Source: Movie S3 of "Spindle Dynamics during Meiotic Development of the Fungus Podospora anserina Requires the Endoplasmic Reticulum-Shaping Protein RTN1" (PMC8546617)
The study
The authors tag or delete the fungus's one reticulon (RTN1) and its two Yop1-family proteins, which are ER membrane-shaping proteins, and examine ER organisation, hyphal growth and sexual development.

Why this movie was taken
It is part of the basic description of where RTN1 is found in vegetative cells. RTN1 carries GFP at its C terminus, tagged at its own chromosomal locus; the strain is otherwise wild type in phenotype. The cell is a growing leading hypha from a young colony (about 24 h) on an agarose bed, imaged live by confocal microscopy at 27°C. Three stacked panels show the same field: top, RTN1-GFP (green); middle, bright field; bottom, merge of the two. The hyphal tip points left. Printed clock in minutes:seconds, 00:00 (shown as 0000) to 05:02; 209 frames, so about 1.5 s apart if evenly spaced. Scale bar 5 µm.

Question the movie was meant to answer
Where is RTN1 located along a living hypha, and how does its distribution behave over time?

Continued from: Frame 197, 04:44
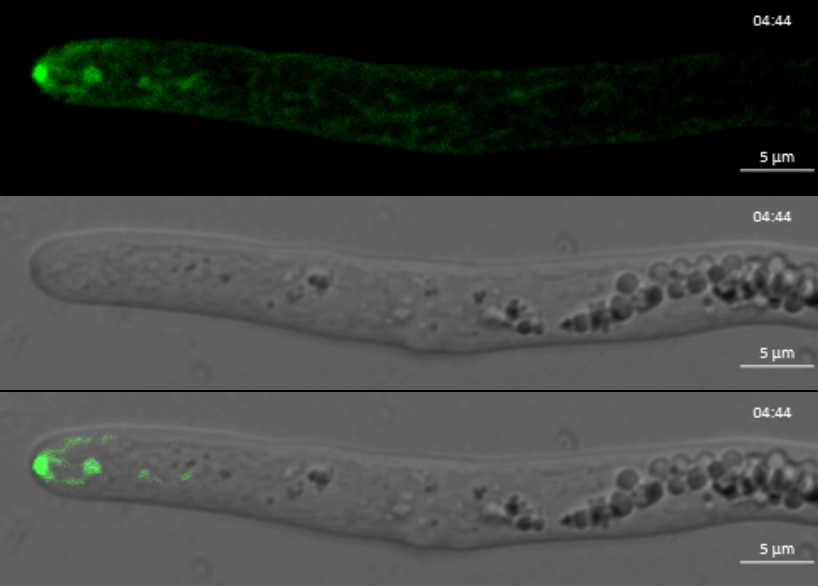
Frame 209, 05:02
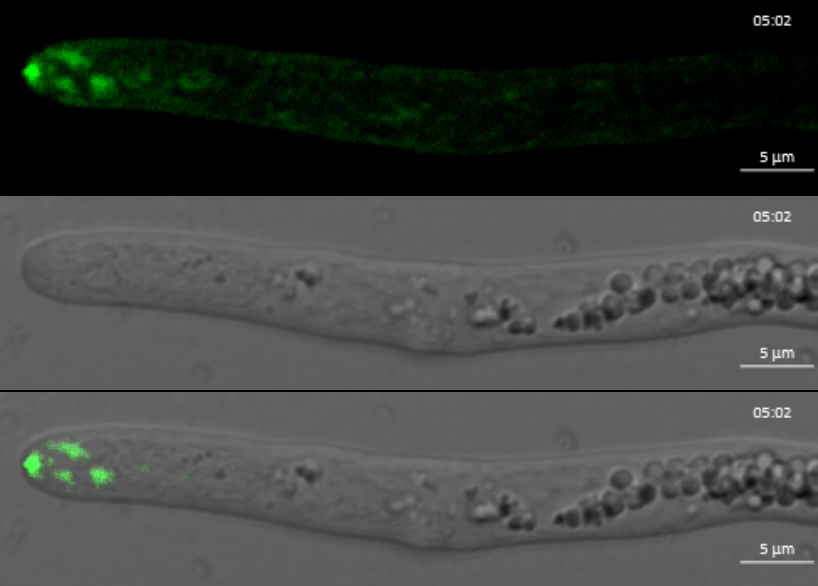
The hypha keeps growing at about 2 µm/min (0.6 µm in 18 s) and divides its front RTN1 into an apical spot and three separate subapical domains. The trailing arms break from the spot, which stays bright and advances with the tip. From about 04:50, RTN1 along one flank condenses into a patch about 2 µm long, while a smaller patch forms along the other. The new focus holds until about 04:53, then elongates and shifts about 0.5 µm rearward and toward a flank, as dark organelles advance 0.4–0.8 µm. ER is probably being pulled or regrouped there, although focus could contribute. The older focus fades to a faint patch.

Over five minutes, RTN1 therefore keeps one persistent pool at the growth site, while its subapical domains assemble, hold or reverse, and disperse within seconds to about two minutes against a fainter ER-like network. In a companion movie from the same study, the apical RTN1 spot lies within about 0.4 µm of the FM4-64-stained Spitzenkörper, which supports that placement here. Whether RTN1 sits there in ER tubules or in other curved membranes remains open.

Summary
The hypha grows by adding surface at its apex, and it reorganises the RTN1-bearing ER behind that site within seconds. The tip advanced about 15.5 µm in 05:02, slowing from about 4 µm/min (to 01:21) to about 2 µm/min (after 03:50), while the older flanks largely kept their place. RTN1 stayed concentrated at the extreme tip throughout, alternating between a compact spot (02:28, 03:50) and a broader form with flank crescents or arms (00:37, about 01:15, 02:48).

Behind the tip, RTN1-rich domains formed, linked and dispersed: a nearly closed loop (about 00:29), an oblique band (00:58), an arch (02:28), a focus present from about 02:38 until it faded by 05:02, and a newer focus from 04:44. These domains lagged behind the advancing cytoplasm, and some reversed (about 01:48–02:22, and after 04:53). The fainter RTN1 network more than about 20 µm back moved tipward by roughly 14 µm, as the dark organelles did. Flow therefore carries the distal ER, while ER near the tip is probably tethered, pulled or renewed in place. Movement through the focal plane can look similar, and bright-field focus shifted near 01:47, 03:58–04:03 and 04:22.

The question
RTN1 forms a steep tip-to-rear pattern: a persistent spot at the growing apex (0000, 01:21, 02:28, 03:50, 05:02), changing patches mostly within about 15 µm behind it, and a faint mottled network with weak peripheral enrichment farther back. The apical pool persists as the tip advances and slows, whereas subapical shapes change in seconds and single domains last up to about two minutes.

This movie has no second marker, but the companion FM4-64 movie places the apical RTN1 spot within about 0.4 µm of the Spitzenkörper. There, both signals weaken together as growth pauses and return together at the new growth site, so the spot follows the growth apparatus. In *Aspergillus nidulans*, peripheral ER strands marked by the translocon protein Sec63 are excluded from the apical dome [PMC3691152]. RTN1 at the extreme tip may thus mark a specialised ER domain or non-ER curved membrane; neither movie decides which. One hypha in one plane also cannot establish how general the behaviour is.

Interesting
1. A low bulge develops on one flank, about 27–31 µm behind the final tip. It begins before the main slowing (a slight kink by 01:43) and is clearer at 02:28, 03:50 and 05:02. It could be an early branch or local bending; RTN1 does not obviously concentrate there. Low confidence. Longer imaging with polarity and cell-wall synthesis markers would test it.

2. Apical RTN1 does not shrink at half the early growth rate: its brightest area is about 0.4 µm² early and 0.6 µm² late, while the network 13–20 µm back dims by about 40%. RTN1 may be retained or replenished at the apex independently of extension rate. Persistence is well supported; the amount is not, because the spot is saturated on display and bleaching and focus affect the distal signal. FRAP, with FM4-64 co-imaging and brief actin or microtubule inhibition, could separate retention from delivery.

3. Dark round organelles keep roughly the same distance behind the tip, the leading cluster about 18–19 µm back, so their growing number in view comes from the whole train advancing rather than crowding toward the apex. Because the distal RTN1 network advances about as far, bulk flow coupled to growth is the simplest cause, with motor transport possible for outliers. Good confidence in the movement, moderate in the cause. Vacuole and lipid dyes, inert-particle tracking and motor mutants would help.

